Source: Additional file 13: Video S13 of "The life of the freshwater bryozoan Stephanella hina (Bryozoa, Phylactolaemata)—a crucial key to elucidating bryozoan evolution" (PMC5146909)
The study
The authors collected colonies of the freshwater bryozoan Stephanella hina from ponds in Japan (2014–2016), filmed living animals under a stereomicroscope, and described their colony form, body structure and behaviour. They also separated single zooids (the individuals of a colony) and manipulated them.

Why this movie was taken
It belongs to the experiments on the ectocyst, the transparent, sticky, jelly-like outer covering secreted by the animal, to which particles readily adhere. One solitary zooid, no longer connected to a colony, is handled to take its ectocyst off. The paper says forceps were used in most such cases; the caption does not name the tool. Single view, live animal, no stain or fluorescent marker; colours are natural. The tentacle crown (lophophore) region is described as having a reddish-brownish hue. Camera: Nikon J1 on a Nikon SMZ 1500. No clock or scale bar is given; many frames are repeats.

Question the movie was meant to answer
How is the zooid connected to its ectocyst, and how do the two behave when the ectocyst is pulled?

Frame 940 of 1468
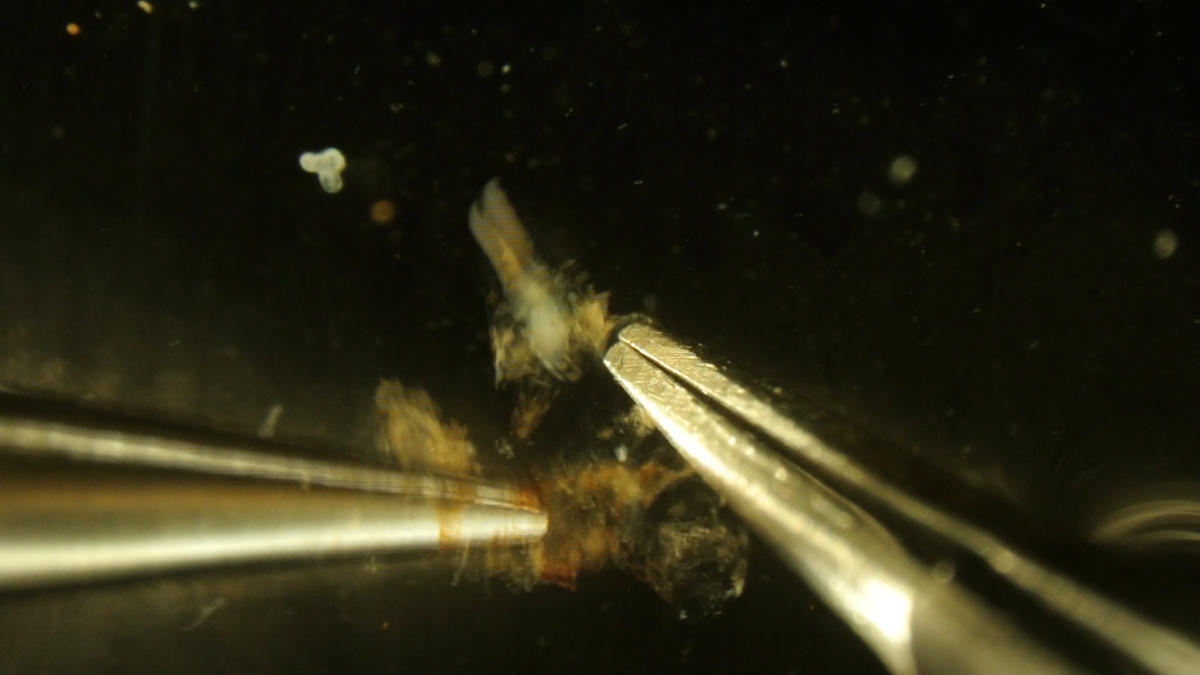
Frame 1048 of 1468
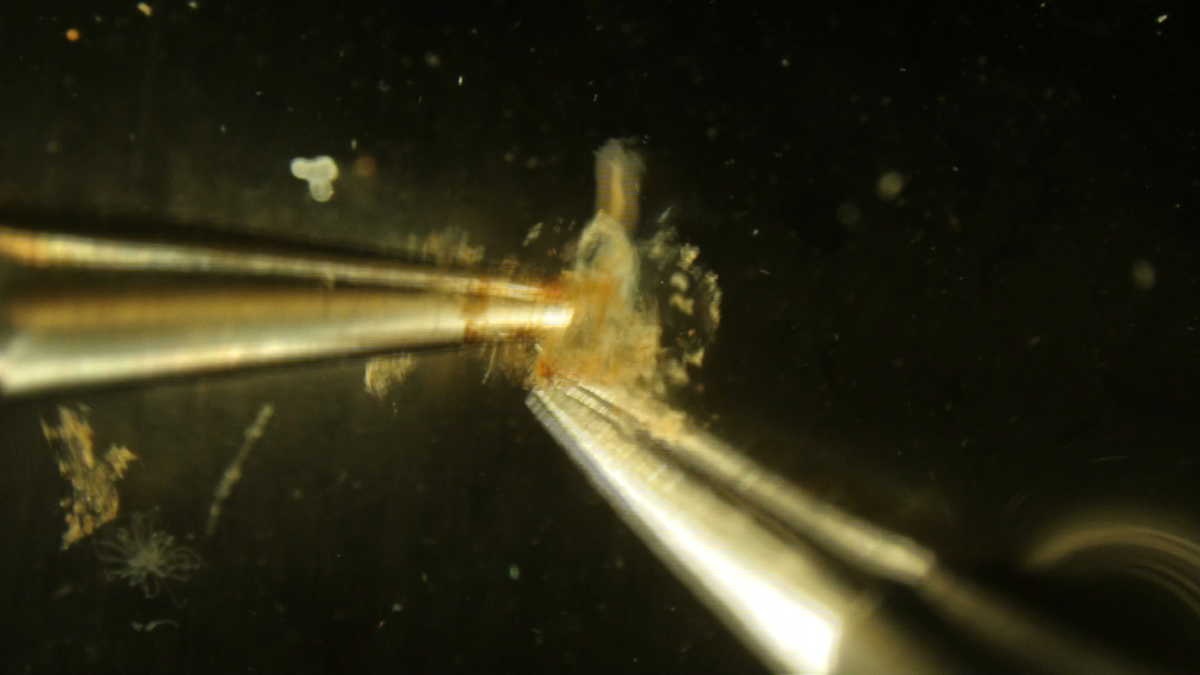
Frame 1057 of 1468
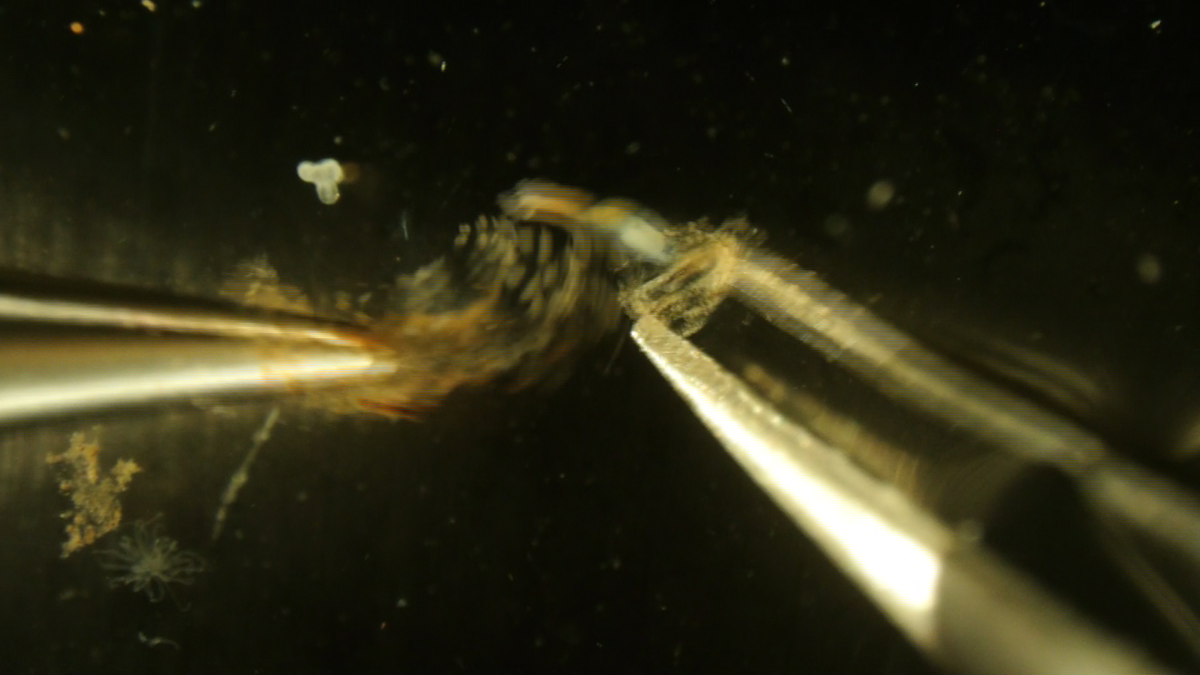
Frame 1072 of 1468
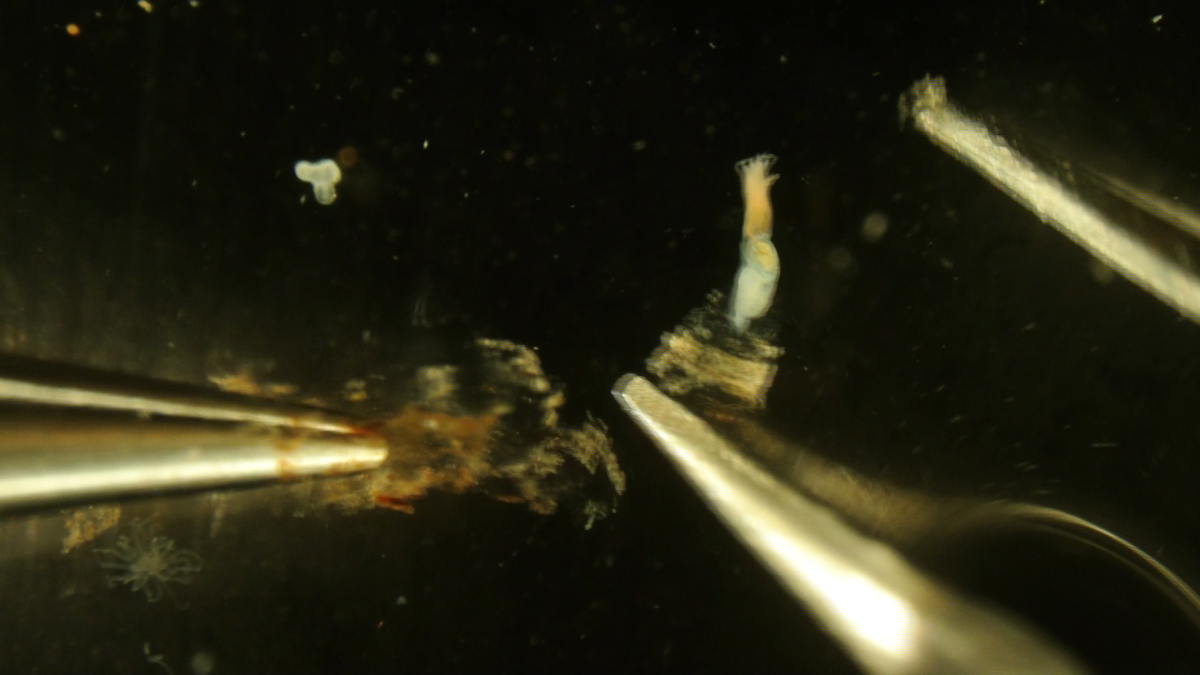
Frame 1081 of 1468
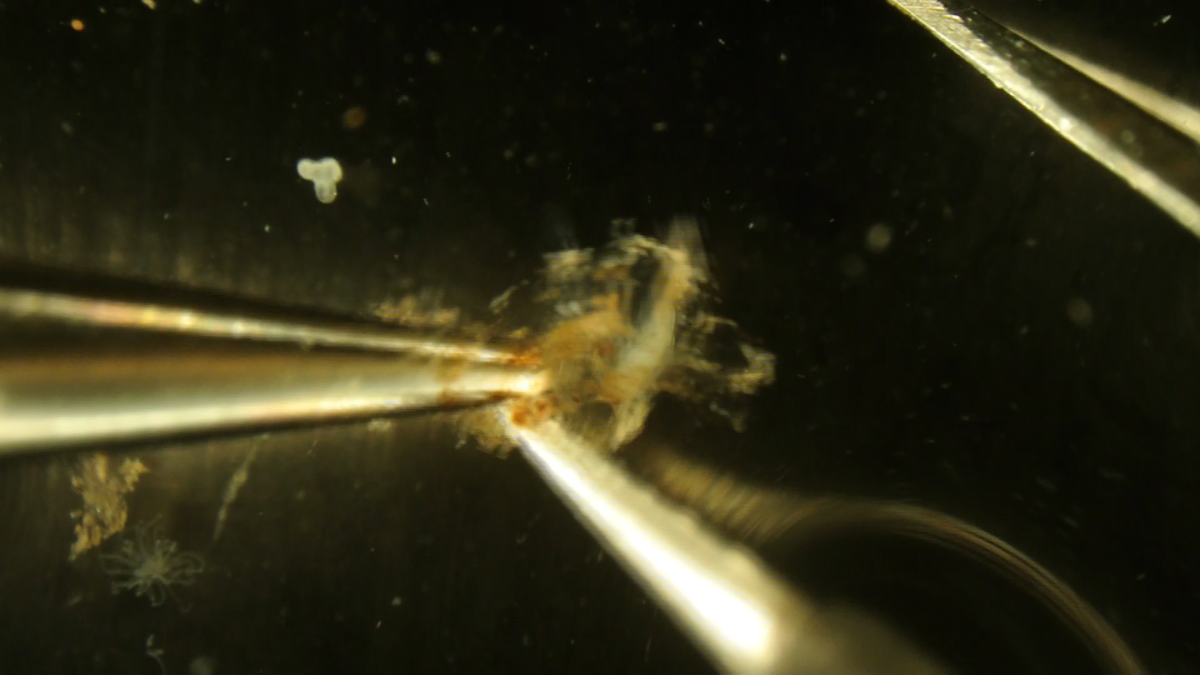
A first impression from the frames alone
The tentacles come out when the collar slides away, not when the stalk parts. The two injuries are separated in order. The stalk has parted by frame 923, yet the reddish lophophore is still a closed point at frames 923 and 965. It frays only while the collar is being drawn toward the base (about 1006-1048), has splayed tips at 1072 and 1132, and is a compact curled tuft by 1216. The paper's stripped-zooid result suggests that the coat matters for retraction. The order here adds a sharper inference: loss of the basal link alone did not release the tentacles, and the sleeve round the upper body may keep the closed bundle in place or give the introvert something to brace against. A delayed effect of stalk damage, muscle fatigue, or pressure from forceps on the collar could also explain it.

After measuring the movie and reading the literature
Tentacles emerge before the collar is pulled away
In the one freshwater moss animal filmed, the tentacle bundle moves outward and one tentacle comes free after its base is torn loose but before the forceps drag off the jelly collar, so removing the collar is not what first lets the tentacles out.

The needed experiment, cutting only the base or slitting only the sleeve in separate animals, is not in these movies, so the cause remains untested. What follows is one zooid and one removal.

The first reader proposed that the tentacles stayed bundled after the basal stalk parted and came out only when the jelly collar slid away. The stalk is stretched at frame 889 and gone by 895, and the tip is indeed a smooth point until 925. But the order then fails. At 931 and 934 the tip is ragged. At 961, 964, 985, 988 and 991, five of five sharp frames, one tentacle stands clear of the bundle. The collar still surrounds the lower body; forceps clamp and drag it only from 994. This meets the reader's own refutation test, though with one tentacle and not a full fan.

Tracking adds detail. Relative to four collar patches, the tip is static before the stalk parts, creeps outward by about 13 pixels between 895 and 919, and steps a further 17 pixels between 925 and 931. Movement therefore begins after the base is lost and before the collar is removed.

Several results weigh against a simple story. Of two sudden recoils of the stump, only one came with a step. Tip-to-stump length hardly changes at the step, so this is mostly a shift of the animal in its sleeve, not clear shortening. A forceps prong closes beside the base at that moment. Most fraying and splaying follow the collar drag.

Other movies argue against a sleeve that holds tentacles shut. In the one S4 cycle viewed closely, tentacles loosen and fan inside an intact sleeve. Figure 7 shows a gap between body and sleeve in all three postures. The stripped zooid of S14 and the regenerating one of S15 keep tentacles outside after touch, but both start protruded and so do not test emergence.

The best account is the paper's own: the retractor inserts at the only attachment, and without it the crown cannot be pulled in. A review adds that body-wall pressure protrudes the polypide against the retractors. That pressure drives this case is inferred. I give basal release about 0.55, forceps about 0.25. What is left as new is only the order of events in a single animal, which the passages read do not describe; interest is low.

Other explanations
1. Sleeve holds the bundle shut or braces the introvert (first reader). For: most fraying (1006-1150) accompanies or follows collar removal. Against: free tentacle at 961-991 with the collar still round the body; S4 tentacles open inside an intact sleeve; gap between body and sleeve in all three panels of Fig. 7. About 0.07 as the cause of first emergence; a part in later splaying is not excluded.
2. Forceps push or squeeze the body or its sticky coat. For: prong closes beside the base at the very step (925-931); the shift is mostly translation; later clamping coincides with more fraying. Against: no prong is visibly on the body wall at 928-934; the free tentacle persists with prongs apart at 985-991; the creep at 907-919 occurs with prongs open. About 0.25.
3. Ordinary delayed protrusion after an earlier retraction. For: slow creep and fraying look like S4. Against: it starts only after the stalk parts and includes an abrupt step. About 0.13.
4. Blur or ghosting artefact. Not supported: sharp frames show the ragged tip and the free tentacle.

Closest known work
PMC5146909 (source; passages opened) is nearest: same species and movie, same basal attachment, retractor support lost when severed, crown left outside. Left as new: only the order of tentacle emergence in this one animal.
PMC7654017 (passages opened): S. hina anatomy; retractors originate at the glandular basal pad; ectocyst touches the epidermis little. No manipulation in the passages read.
PMC13171971 (passages opened): body-wall contraction raises coelomic pressure and protrudes the polypide, with retractors as antagonists. General mechanism, no cutting.
PMC5688826 (passages opened): muscles of other gelatinous species; duplicature bands prevent complete eversion.

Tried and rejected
Collar as a retaining ring: rejected for first emergence. My earlier claim that trunk shortening clearly pushed the bundle out: withdrawn, because length changes only about 7 px at the step and the first recoil had no step. One call-16 patch that locked onto the body: discarded and replaced in a check. Frame-to-second conversion: no clock, not attempted. Search for isolated zooids without ectocyst: only the source paper was relevant.

